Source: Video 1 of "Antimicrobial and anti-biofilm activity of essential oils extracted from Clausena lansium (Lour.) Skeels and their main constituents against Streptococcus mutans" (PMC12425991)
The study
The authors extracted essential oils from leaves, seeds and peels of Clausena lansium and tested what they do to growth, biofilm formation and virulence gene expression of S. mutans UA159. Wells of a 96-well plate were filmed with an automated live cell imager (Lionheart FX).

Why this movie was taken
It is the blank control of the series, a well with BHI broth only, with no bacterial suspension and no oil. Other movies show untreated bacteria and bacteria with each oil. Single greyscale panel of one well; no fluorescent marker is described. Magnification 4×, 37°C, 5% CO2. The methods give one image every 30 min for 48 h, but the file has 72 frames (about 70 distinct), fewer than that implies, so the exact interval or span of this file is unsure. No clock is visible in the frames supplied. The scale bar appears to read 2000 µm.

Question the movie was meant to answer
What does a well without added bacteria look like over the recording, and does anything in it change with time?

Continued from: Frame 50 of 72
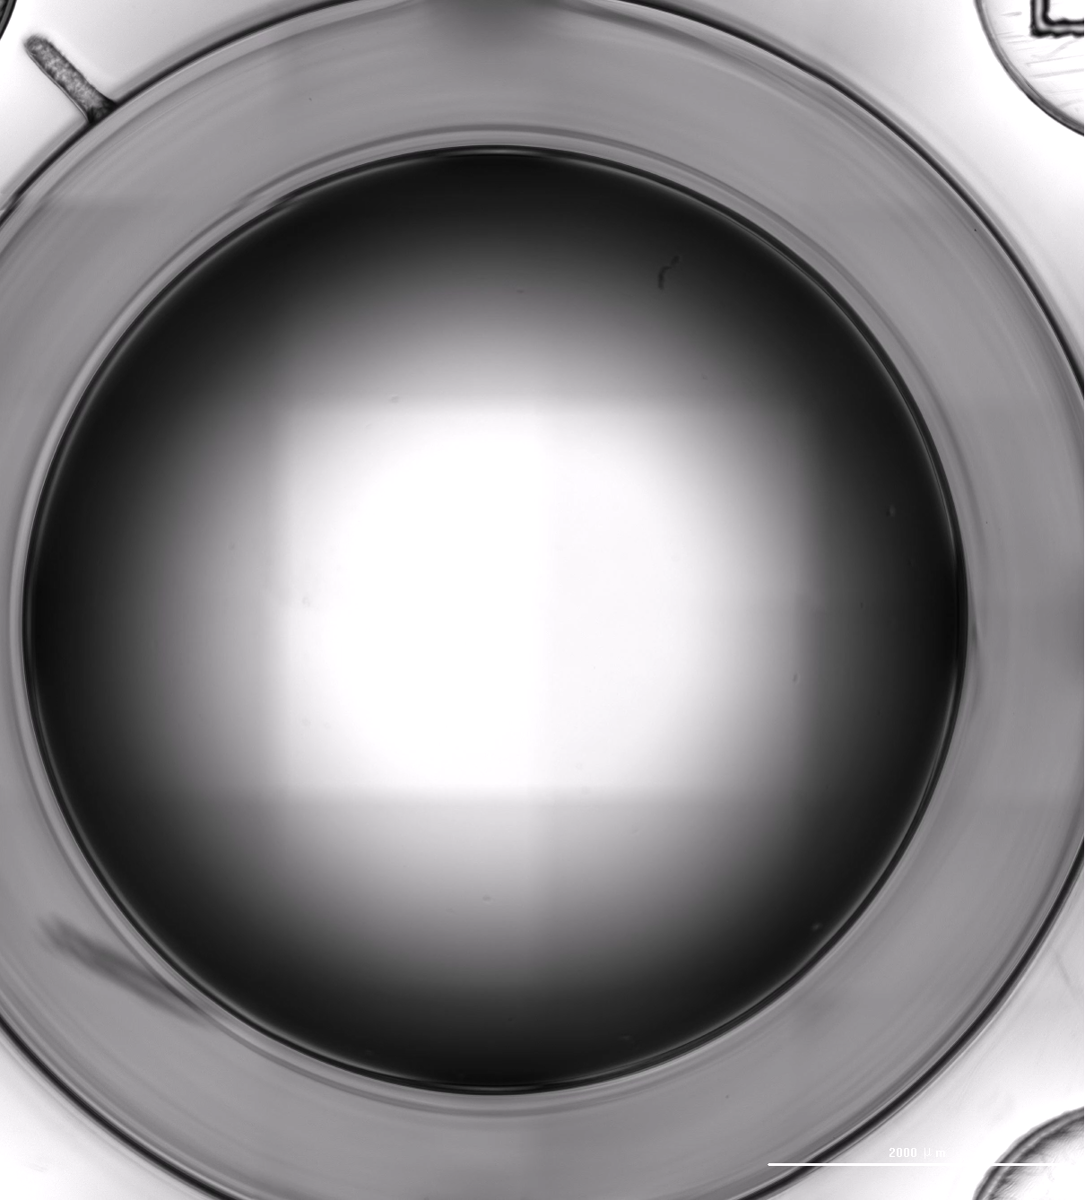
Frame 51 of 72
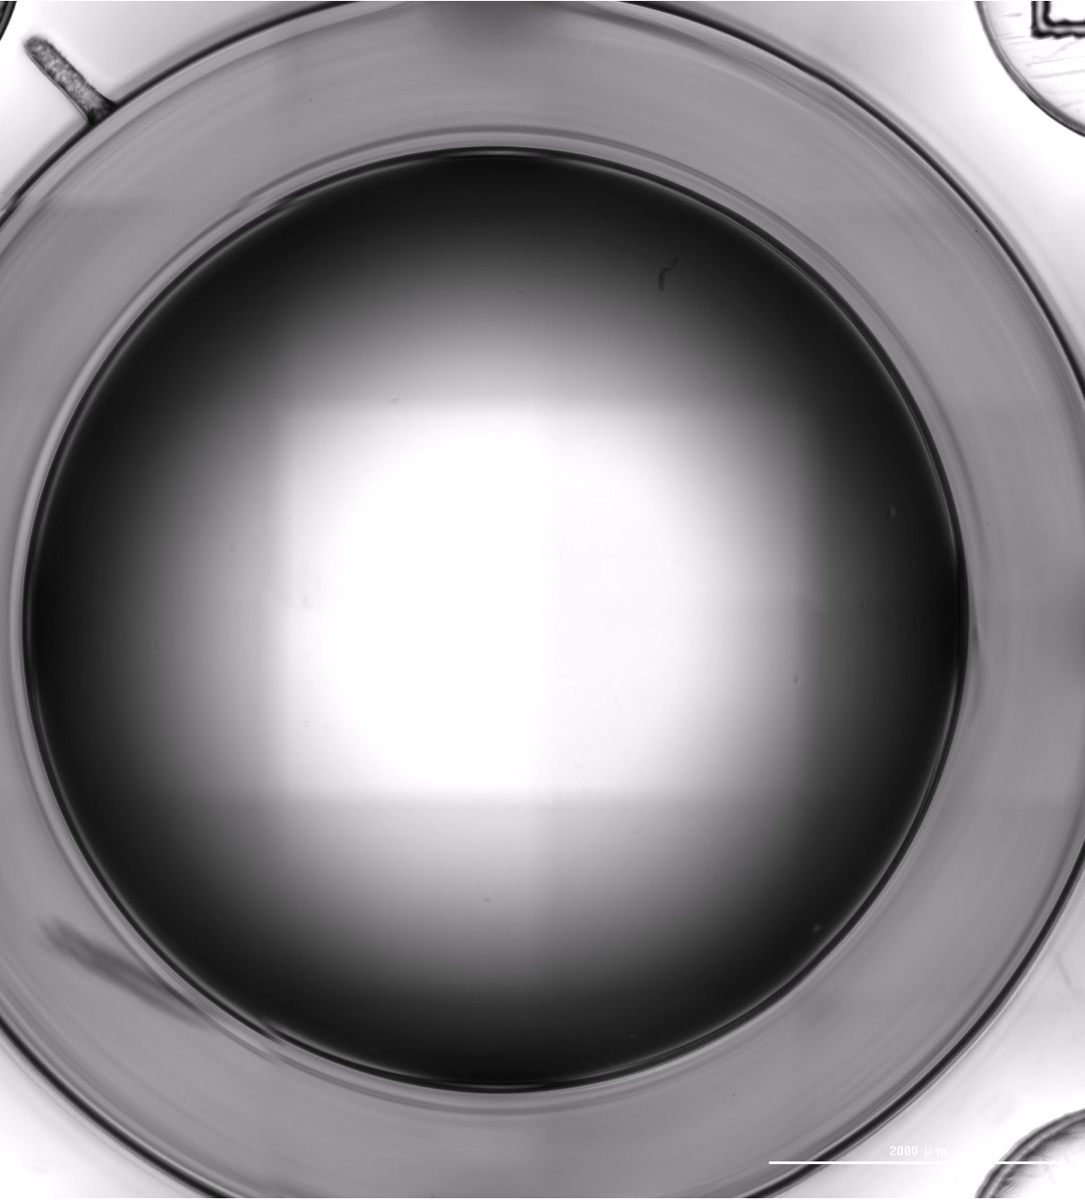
The broth still shows no visible microbial population, and nothing biological changed in this single step. No colony, chain or film has appeared, the curved mark and the speck between the centre and the wall are the same size, and the grey zone has not hazed overall. Two faint specks near the wall moved slightly, but they moved together and the adjacent wall shifted too, so this is a change in image-tile alignment rather than drifting particles or motile cells.

At 30 minutes per frame, about 25 hours have passed. One more half-hour is less than a typical doubling of *S. mutans*, so it adds little to the growth test on its own. It does show that tile alignment can mimic small movements and brightness changes near the wall, so only persistent clouding or enlarging deposits should count as growth.

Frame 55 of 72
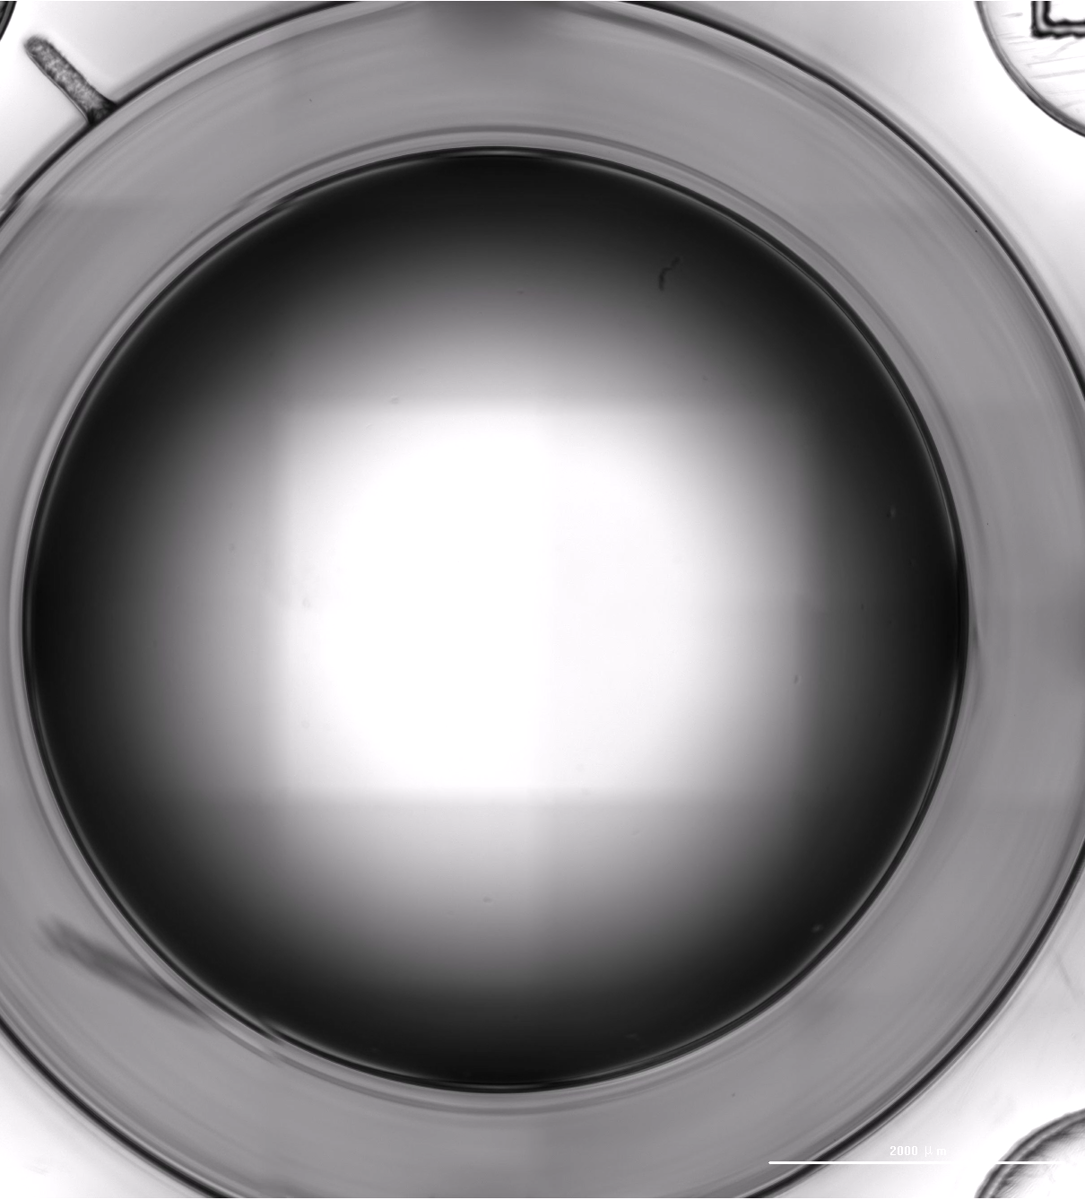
The broth still shows no visible microbial population. The floor carries no colony, chain or granular lawn, and the curved mark and the specks around the centre keep their size and place. The unsaturated ring around the centre is marginally brighter and the zone toward the wall almost 1% darker, so the slow steepening of the light gradient continues. There is no sustained clouding, which should dim both.

At 30 minutes per frame, about 27 hours have passed. Without a lag, one founder doubling hourly could now have left over 100 million cells, or roughly 10⁹ per millilitre in 100–200 µl. That is near the density at which rich-broth cultures usually stop growing, and it should cloud the medium or settle as a visible deposit. Fast growth from the start, dispersed or attached, is therefore very unlikely. A founder doubling every two hours would have left only about 10,000 cells, so slow or late contaminants could still go unseen if dispersed.

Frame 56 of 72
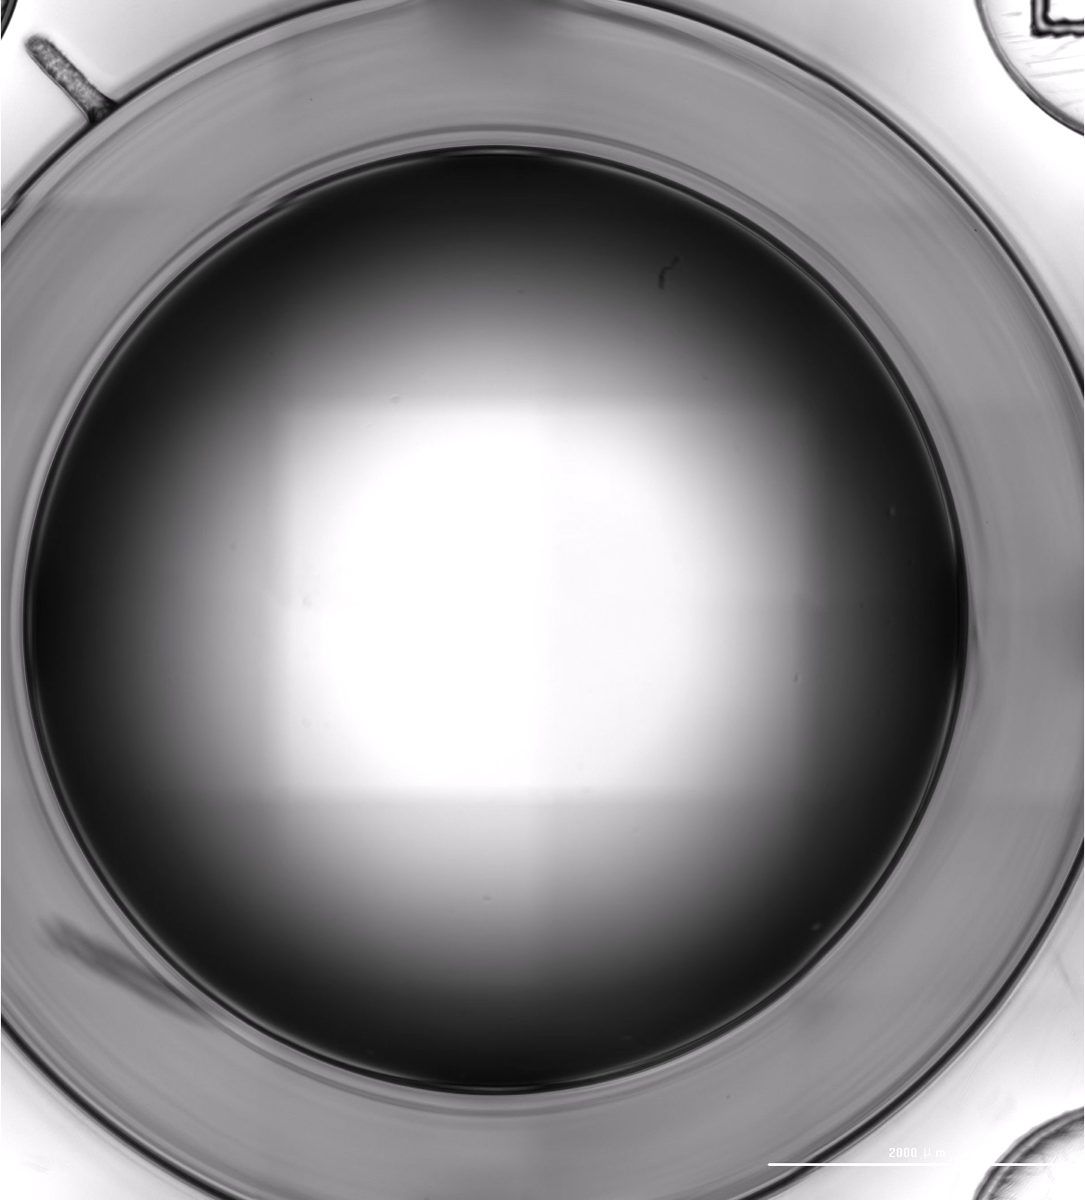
The broth still shows no visible microbial population, and nothing biological changed in this single step. No colony, chain or film has appeared on the floor, the curved mark and the lasting specks around the centre have not enlarged, and the unsaturated grey zone has not clouded. The only clear difference is that a small break in the well's wall outline has closed and a few specks near it sit very slightly differently. This is the image-tile alignment changing again, not movement of particles or cells.

At 30 minutes per frame, about 27.5 hours have passed. One more half-hour adds little on its own. A contaminant doubling hourly from the start should already have clouded the medium or left a deposit, so the remaining possibility is still a slow or late starter, which only the later frames can test.

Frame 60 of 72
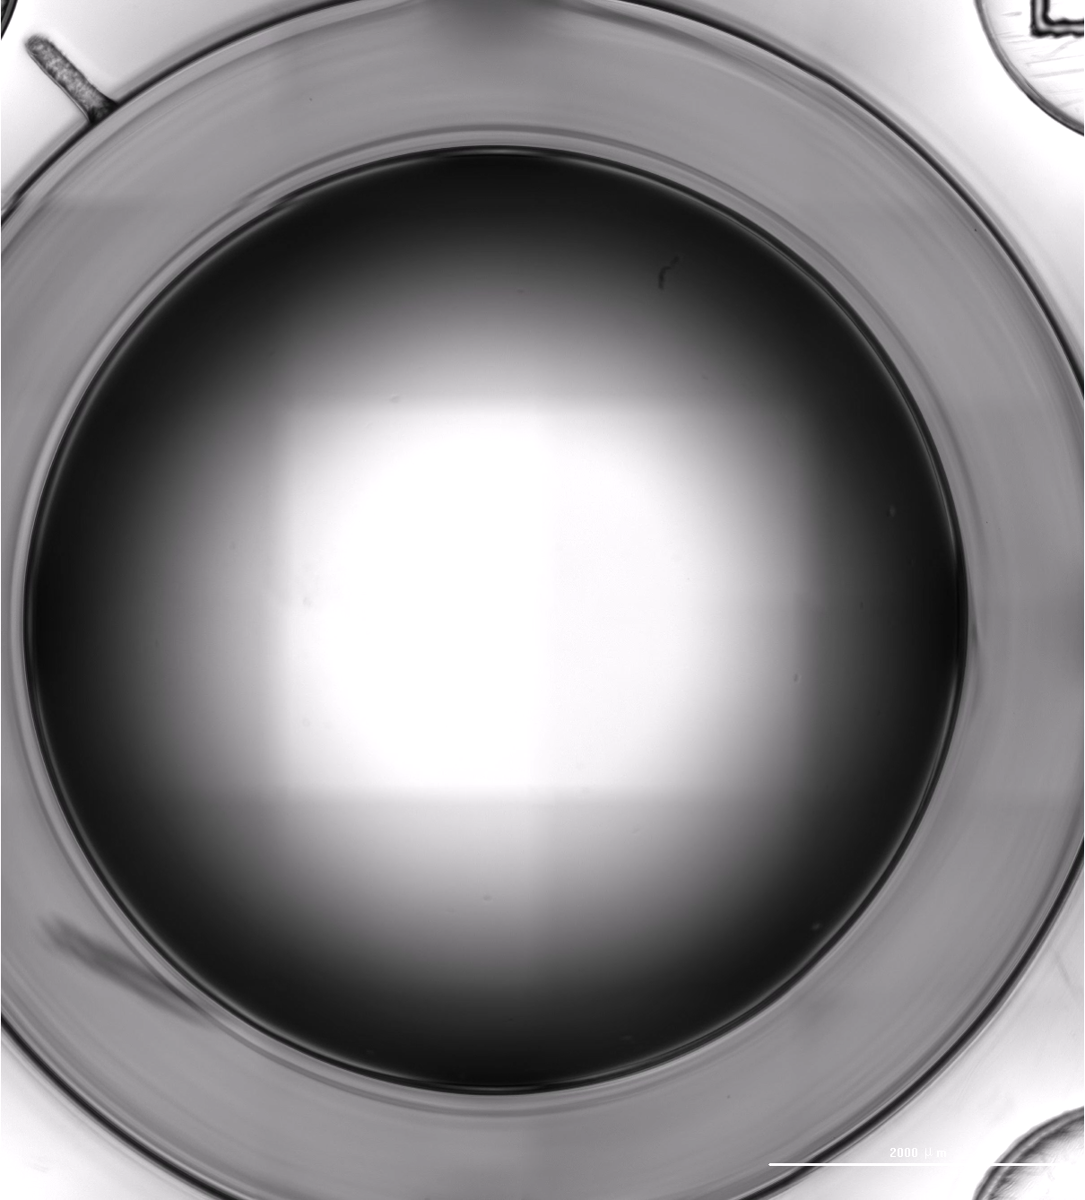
The broth still shows no visible microbial population. No colony, chain or film has appeared on the floor, and the curved mark and lasting specks have neither enlarged nor gained neighbours, as dividing cells would probably make them do. The unsaturated ring around the centre has not clouded and is marginally brighter, while the zone toward the wall is about 1.5% darker. The gradient is thus still steepening slowly, as a gradually deepening meniscus would make it, with no sign of precipitation.

At 30 minutes per frame, about 29.5 hours have passed. Without a lag, one founder would need to double about every 1.25 hours or faster to reach the 10 to 20 million cells that begin to cloud 100–200 µl, so dispersed growth at that pace is now unlikely. A founder doubling every two hours would have left only about 27,000 cells: invisible if dispersed, and if clumped a spot perhaps 25–30 µm wide, near the detection limit here. Slow or late contaminants therefore remain possible.

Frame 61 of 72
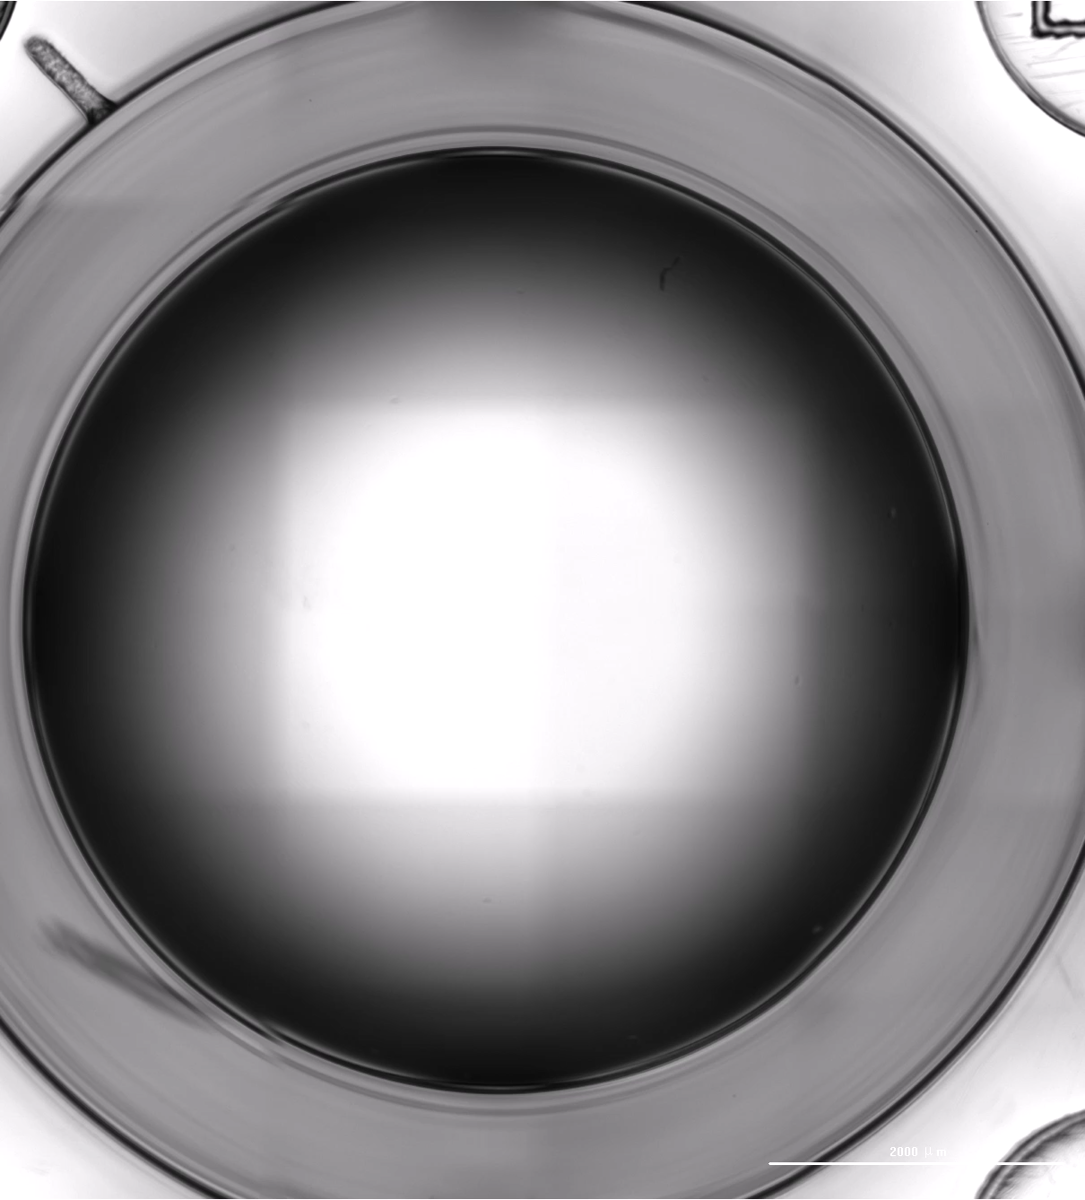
The broth still shows no visible microbial population, and nothing biological changed in this single step. No colony, chain or film has appeared on the floor, the curved mark has not enlarged, and the unsaturated grey zone has not clouded. Several lasting specks sit very slightly differently, but parts of the plastic wall shifted with them and a small break reopened in its outline, so this is image-tile alignment again, not drifting particles or motile cells. A few faint specks around the bright centre look marginally clearer without growing, which probably reflects a small focus difference.

At 30 minutes per frame, about 30 hours have passed. A founder doubling every two hours would have gained only a quarter of a generation in this step, reaching about 33,000 cells, so the unchanged view barely tightens the limit on slow or late contaminants.

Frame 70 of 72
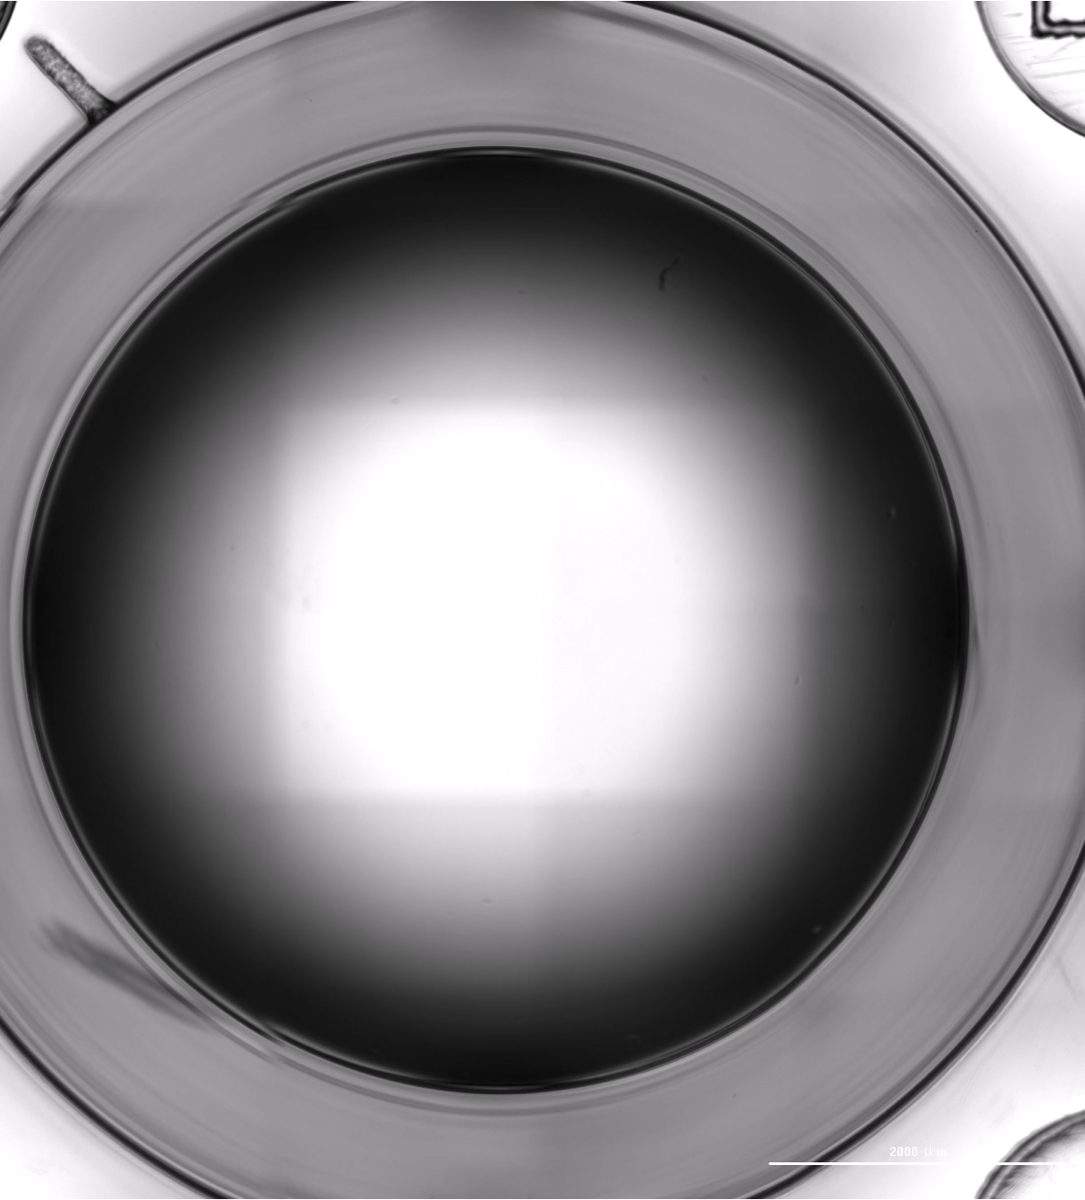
The broth still shows no visible microbial population. No colony, chain or film has appeared on the floor, and the curved mark and lasting specks keep their size and place. The liquid has not hazed: the unsaturated ring around the centre is slightly brighter, while the zone toward the wall has darkened by nearly 3%. This is the same slow steepening of the light gradient, still fitting a meniscus that deepens as water is gradually lost, although volume itself is not measured.

At 30 minutes per frame, about 34.5 hours have passed. Without a lag, one founder doubling about every 1.4 hours or faster should by now have begun to cloud 100–200 µl, so dispersed growth at that pace is unlikely. A founder doubling every two hours would have left about 150,000 cells: too few to haze the broth if dispersed, but about 50 µm wide if clumped on the floor, which should be detectable here. The remaining possibilities are therefore slow dispersed growth, a late starter, or cells that never grew.

